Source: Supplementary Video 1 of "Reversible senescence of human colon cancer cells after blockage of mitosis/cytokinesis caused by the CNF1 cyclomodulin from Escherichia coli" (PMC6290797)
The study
The authors treat cultured HCT-116 human colon cancer cells with purified recombinant cytotoxic necrotizing factor 1 (CNF1), an Escherichia coli protein toxin that activates the Rho-family GTPases RhoA, Rac1 and Cdc42, and examine how the cells respond and what becomes of them.

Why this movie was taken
It follows the shape and behaviour of HCT-116 cells during exposure to 5 nM CNF1; a companion movie shows untreated cells. It is a single panel of live phase contrast imaging in greyscale, with no fluorescent marker or stain. Cells were seeded at low density in a 35-mm dish and kept at 37 °C with 5% CO2. Images were taken every 10 min; the printed clock (h:min) runs from 00:00 to 48:00. The paper does not state exactly how 00:00 relates to the moment of toxin addition. Scale bar 50 µm.

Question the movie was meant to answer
What happens to the shape, nuclei and division of individual cells over two days with CNF1?

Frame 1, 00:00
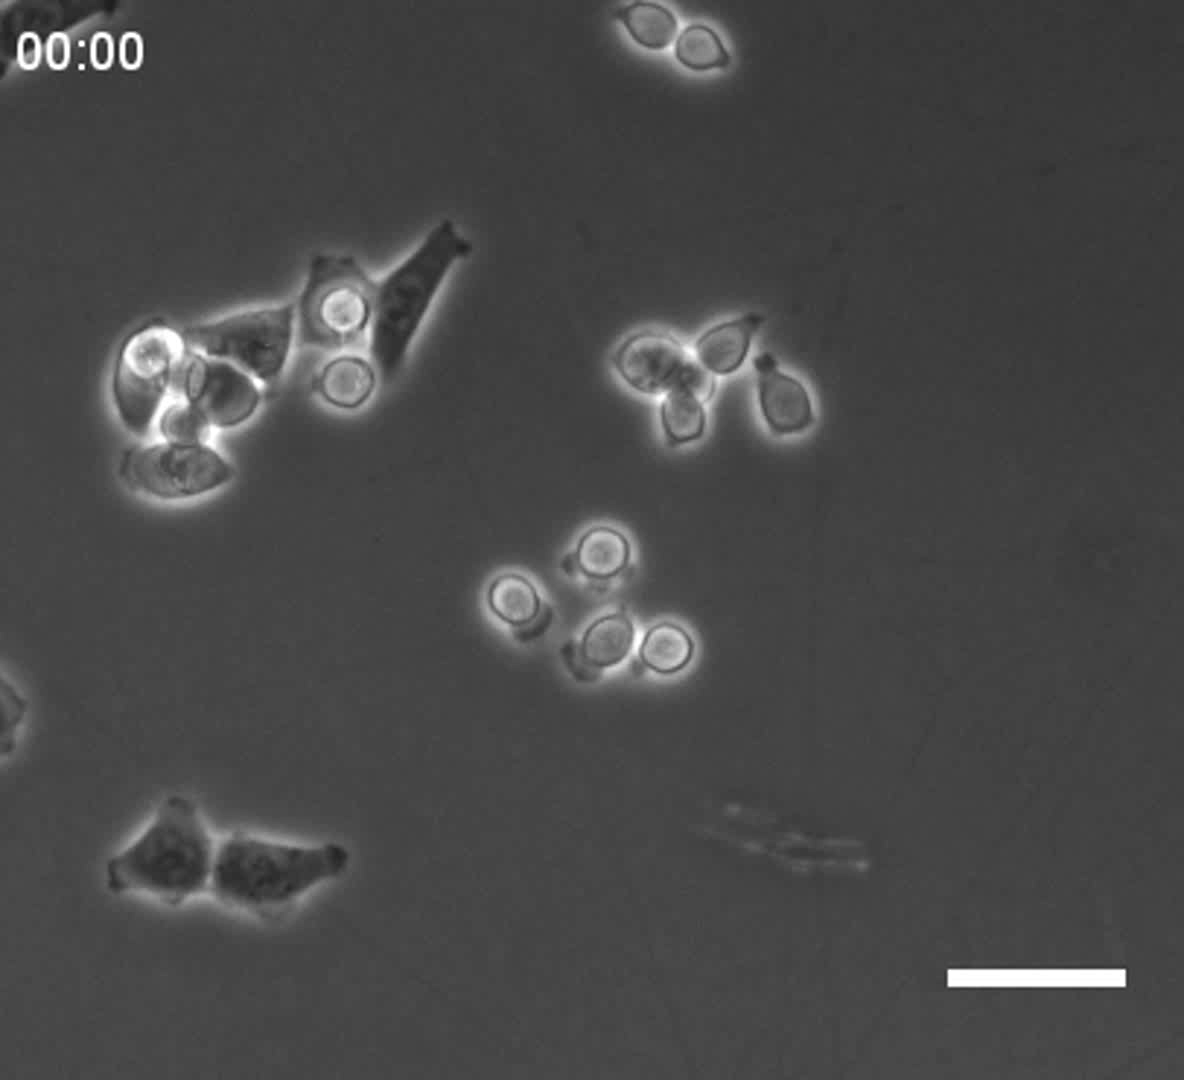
HCT-116 cells are epithelial colon cancer cells that attach, spread, crawl and divide by remodelling their actin cytoskeleton. Rac1 and Cdc42 drive the protrusions at the edge. RhoA drives actomyosin contraction, including cell rounding in mitosis and the ring that splits the daughters in cytokinesis. Each GTPase normally switches itself off by hydrolysing GTP. CNF1 enters by endocytosis and deamidates one glutamine in the switch region (Gln63 in RhoA, Gln61 in Rac1 and Cdc42), which locks the protein on. The experiment therefore asks what happens to shape and division when these cycles cannot be reset. In other cell types, CNF1 causes spreading and multinucleation.

The cells here are still small, and their adhesion is uneven. A few have flattened into thin, phase-dark polygons or spindles about 35-50 µm long, some touching in small epithelial groups. Many others remain thick, bright-rimmed spheres about 15 µm across, and several of these push out a short, dark lamella on one side, so they are probably still spreading after seeding. Some round cells could instead be mitotic, newly divided or unhealthy, and one still cannot separate these. No giant or clearly multinucleate cell is evident, so any toxin effect on size or nuclear number has yet to show.

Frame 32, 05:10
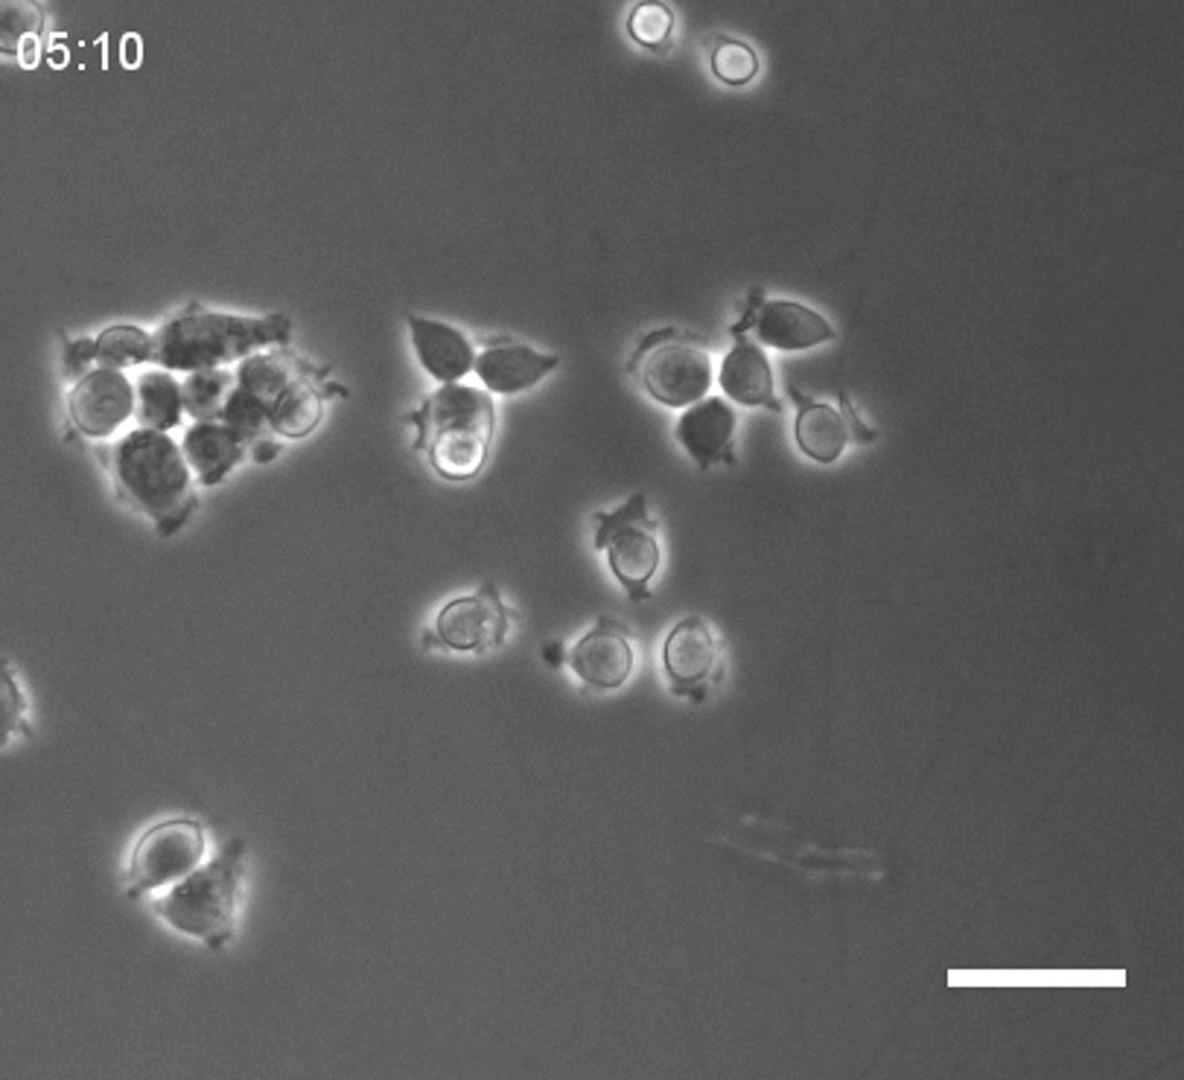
The cells are cycling between protrusion and contraction without yet settling into stable spreading, and division still works in at least one of them. A flat spindle cell rounds into a bright sphere by 01:20, and its flat neighbour by 01:40. Around 02:00 the spindle cell is replaced by two small cells that spread side by side and later become mirror-image teardrops. It therefore most likely completed mitosis and cytokinesis, so RhoA-driven cleavage is not yet blocked there. Its neighbour stays round for about 70 minutes, then flattens by 03:00 as one cell. That is long for a simple contraction, so cytokinesis may already have failed in it, but its nuclei are not resolved.

Rounding alone does not prove division. In the lower pair, one cell balls up by 03:20 and reattaches by 04:10, yet two cells remain at 05:10. That could be plain actomyosin contraction or an unsuccessful mitosis.

The small spheres extend and withdraw ragged dark lamellae, and the large island compacts behind a frilled border. Such ruffling would fit Rac1 activation by CNF1, but untreated HCT-116 cells can also ruffle. No giant cell has appeared, perhaps because toxin uptake and its consequences take longer.

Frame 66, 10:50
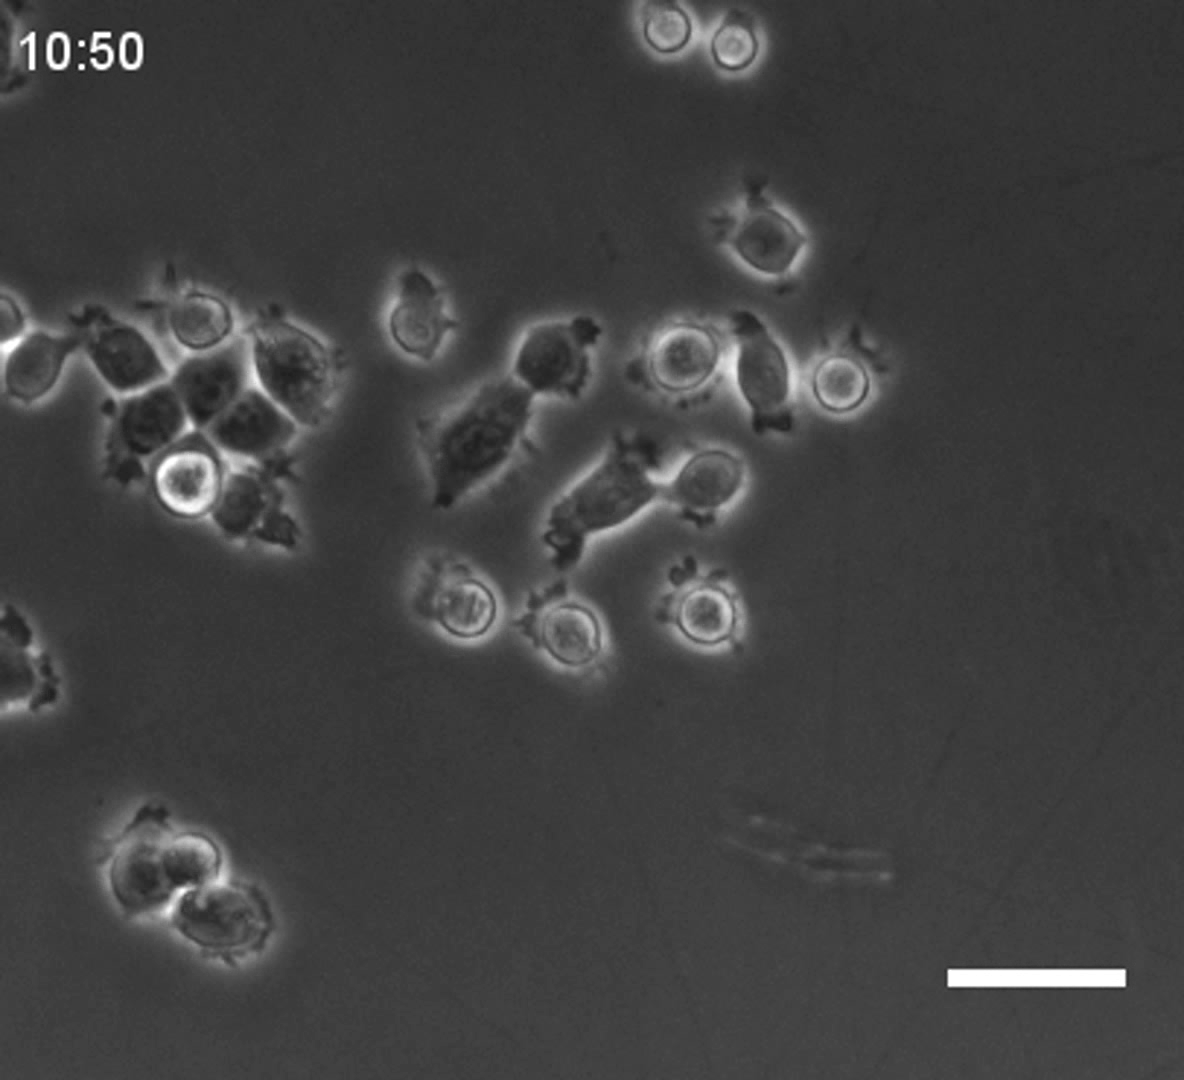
The cells are becoming more motile and ruffled, loosening their contacts, while rounding and division give mixed outcomes. The large island sheds cells outward and the mirror-image teardrops separate. Almost every attached cell carries knobbly dark ruffles, consistent with sustained Rac1/Cdc42 activity, though unproven without the control. One small round cell most likely crawls from the central group about 140 µm to the lower pair, so the third cell there is an arrival, not a daughter.

In the island, the left cell is a sphere from about 05:40 and becomes two equal spheres at 06:30 that lie at the field's edge by 08:00, so it probably divided. Two other cells do not. A cell in the right-hand group is a smooth sphere from 06:20 to 07:00, then flattens by 07:30 as one cell. The elongated upper cell of the island rounds at 07:30 and respreads by 09:10, about 100 minutes later, also as one large cell. These could be failed cytokinesis or contraction without mitosis, but both rounded phases are long enough for mitosis. The lower island cell is a bright sphere from 09:10 to 10:50, perhaps in mitosis, with its outcome still open. Multinucleation cannot yet be confirmed.

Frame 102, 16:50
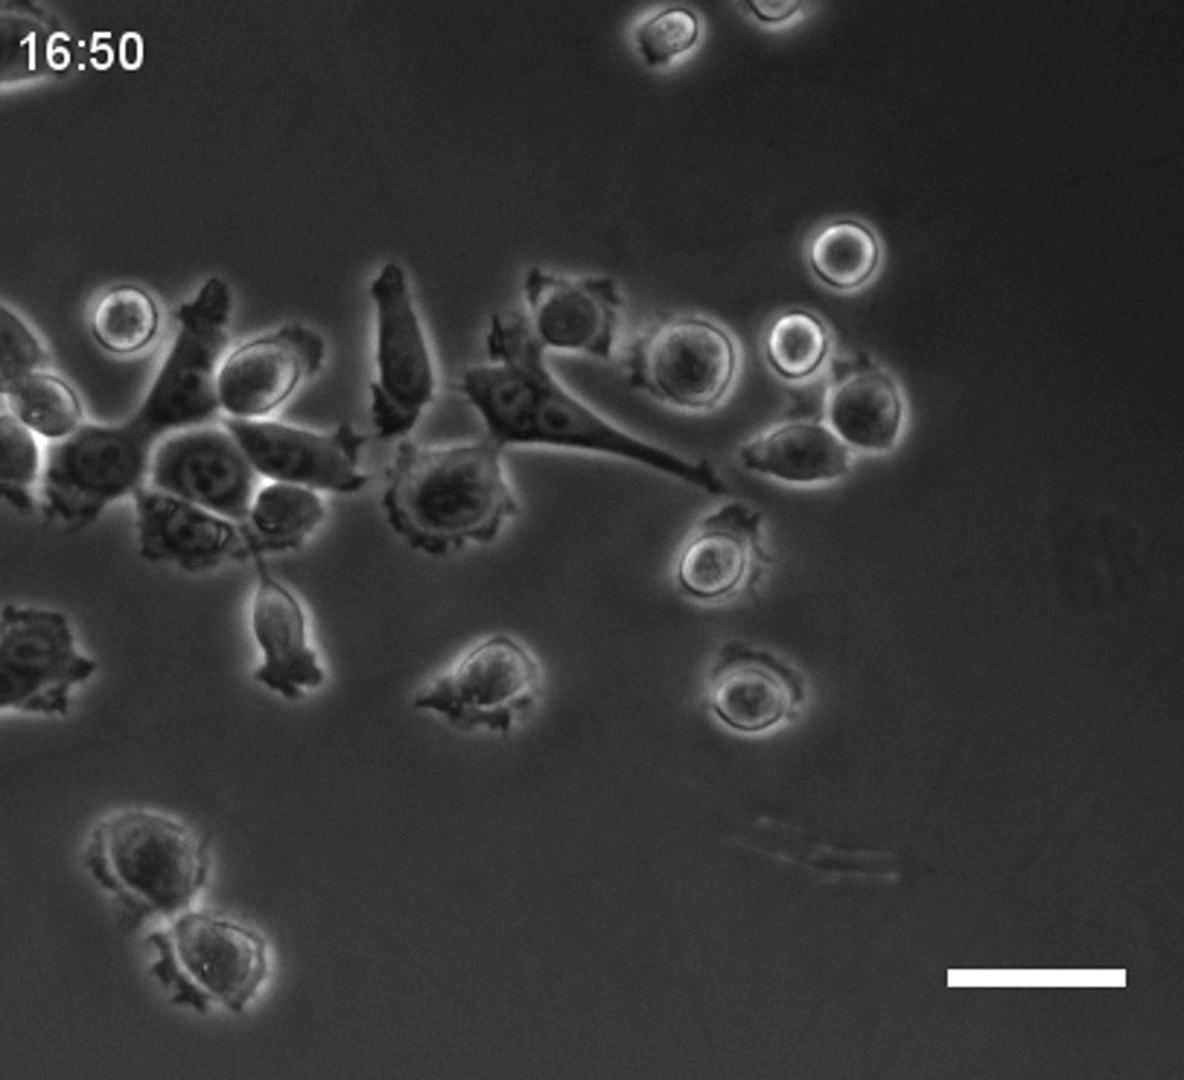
Cell division is now failing in several cells, and in one the failure comes after a complete-looking cleavage. Below the right-hand group, a smooth sphere is pinched at its equator by 12:20 and forms two small spheres, clearly apart by 12:40. One daughter flattens while the other stays a ball about 12 µm wide beside it. Between 13:50 and 14:00 that ball disappears as a separate body, without any cell leaving, so it was most likely taken back by its sister or fused with the adjoining cell. The adjoining cell had itself rounded from about 12:10 to 13:10 and flattened undivided.

In other cells no furrow appears. The central spindle cell is a sphere from 13:20 to 14:10, respreads as one cell by 14:20, and at 16:50 shows two nuclei side by side and a tapering tail, making it about 75-80 µm long. A cell farther to the lower left is a sphere from 14:10 to 14:50 and by 15:50 is one spread cell, apparently with two nuclei.

Cleavage needs RhoA to be confined to the equator and recycled, with Rac1 kept low there. GTPases locked on by CNF1 would probably disturb both, so a ring may not form, or a bridge may not be sealed. Occasional spontaneous failure remains possible without the control.

The island's bright sphere becomes two unequal rounded lobes by 11:10, but its final outcome is unclear. The uppermost spindle is a sphere by 16:40, from mitosis or contraction.

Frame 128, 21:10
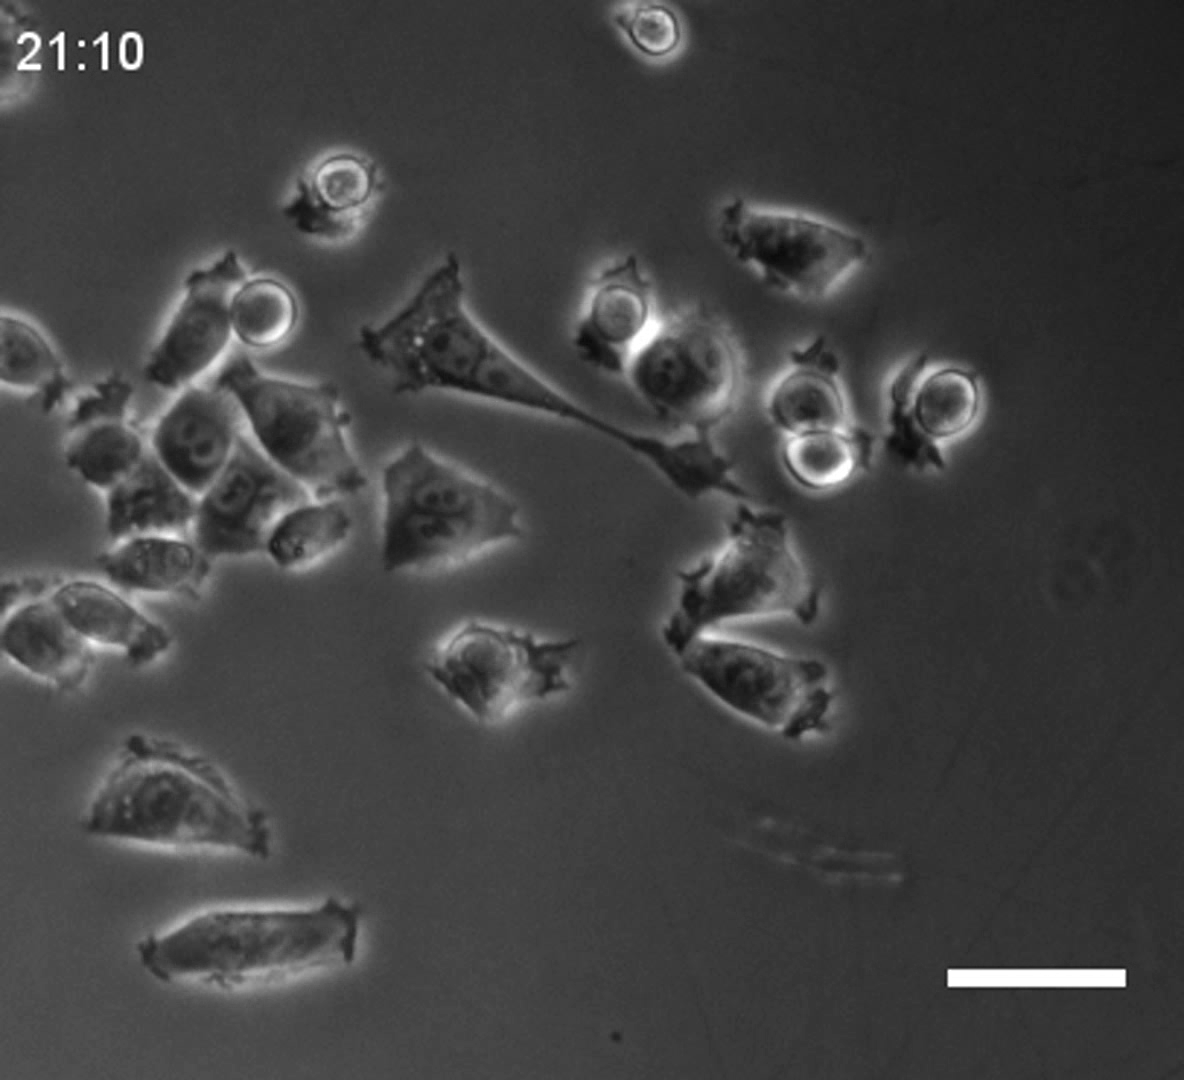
The binucleate state is lasting, so the cleavage failure looks stable rather than a delayed division. The long central cell remains undivided more than six hours after respreading, and stretches to about 110-120 µm as its tail ends in a spread, ruffled foot. The broad cell directly below it flattens into a polygon, and by 20:50 two nuclei with clear nucleoli lie close together in it. This cell did not round in this interval or at 14:10-14:50. It is the one that rounded beside the future teardrops at 01:40-02:50 and respread undivided, so its cytokinesis probably failed then. Flattening with active edges fits locked-on Rac1 and Cdc42, while poor retraction of the tail could explain the long cell's length.

The island rounds and respreads quickly. Around 18:20 it holds several bright spheres, including a two-lobed pair that may be cleaving, and by 20:30 most have flattened. Crowding hides the lineages, and paired dark spots there could be nuclei or nucleoli.

The uppermost sphere stays round for nearly an hour and respreads by 18:00 as one cell with no added neighbour. Its rounding could be failed mitosis or contraction alone; it rounds again around 20:10 and reopens by 20:30, which is too brief for mitosis.

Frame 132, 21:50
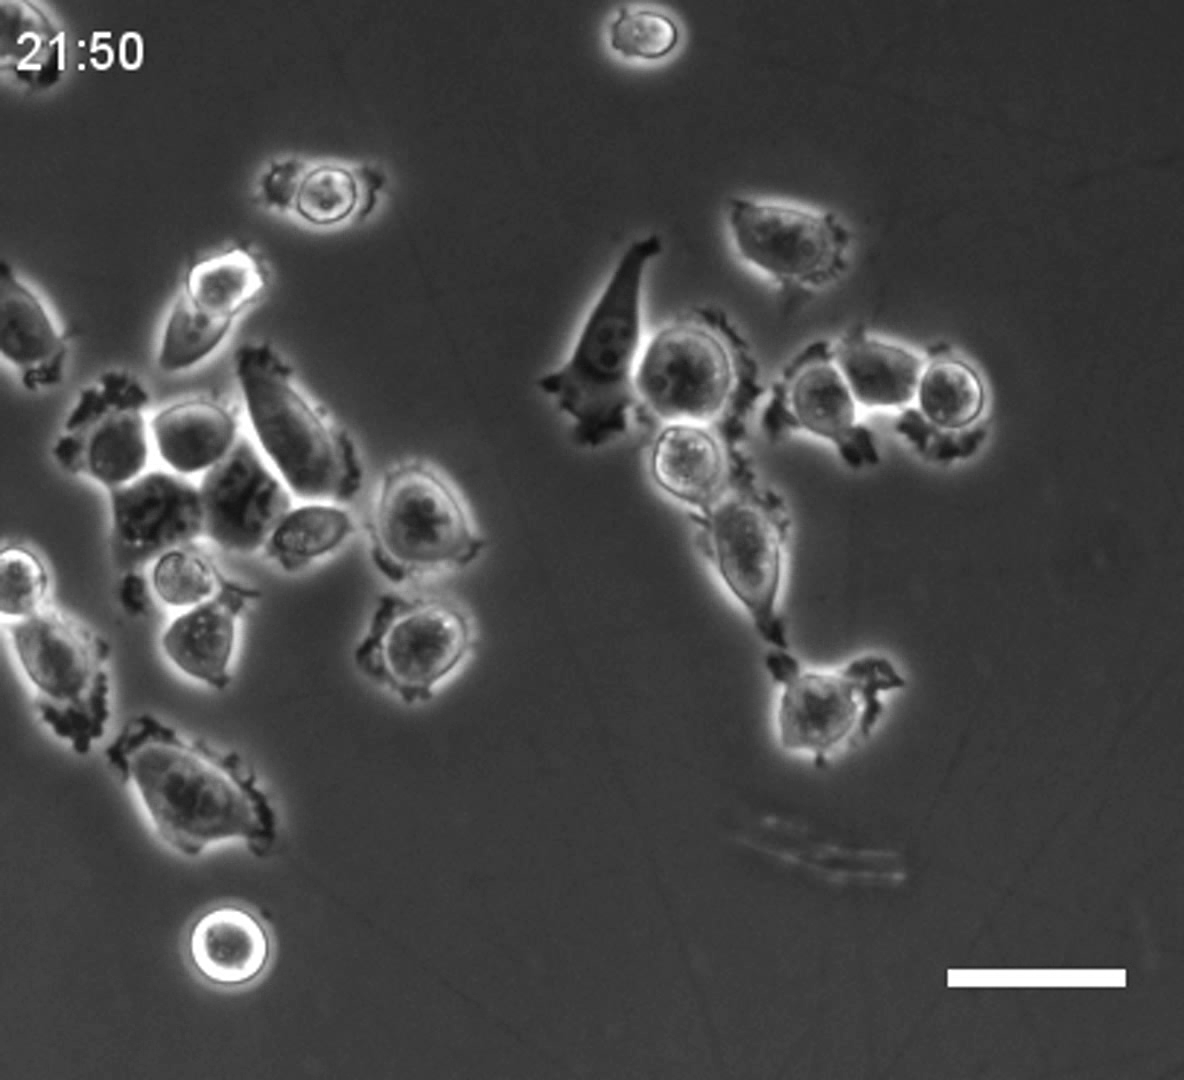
The binucleate long cell still contracts strongly, so its extended tail was a tense, temporary state. Its body first slides toward the tail foot, keeping the strand until 21:40. Within ten more minutes the strand has gone, and a bright sphere about 20 µm wide, most likely this cell, sits against its neighbours. Loss of front adhesion with actomyosin pulling on the remaining foot would explain this, as would locked-on RhoA. It weakens my suggestion that the tail could not retract.

Rounding here is often reversible contraction. A cell below the broad binucleate one balls up at 21:20, flattens by 21:30 and rounds again by 21:50, too fast for mitoses. On the right, a bright sphere wedges between two cells and spreads without adding a cell. The broad binucleate cell also compacts, undivided.

The lowest spindle becomes a bright sphere in the last ten minutes; mitosis or contraction remains open.

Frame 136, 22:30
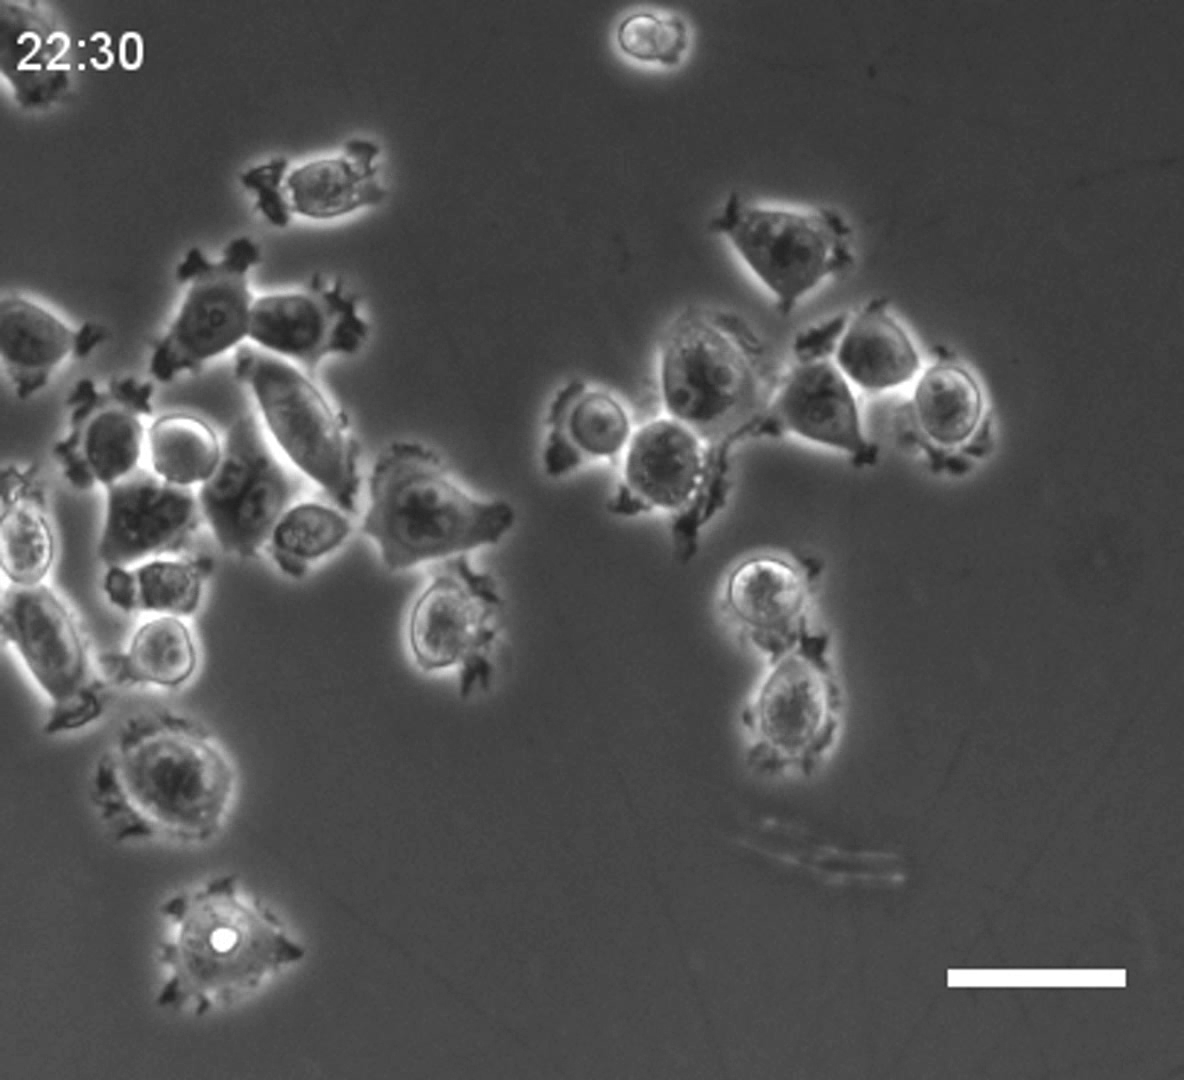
The lowest cell most likely fails cytokinesis, making it the clearest candidate in this interval. It stays a bright sphere for about 30 minutes, puts out small ruffles by 22:20, and flattens into one polygon by 22:30 without a visible furrow or second cell. That is short for mitosis, and its nuclei are obscured, so contraction without mitosis remains possible.

Elsewhere, cells switch between contraction and spreading within one or two frames. The dark spindle beside the central group pulls in its nearly 60 µm body by 22:00, while the small sphere attached to the teardrop above the island spreads by 22:10, giving two ruffled cells where there were already two. Actomyosin contraction and edge protrusion thus both remain active, as expected if CNF1 holds several Rho GTPases on together, though untreated cells are needed to show excess.

One island cell rounds by 22:00 and is still round, perhaps in mitosis. Its neighbour shows two oval bodies, possibly nuclei, but large nucleoli would look similar.

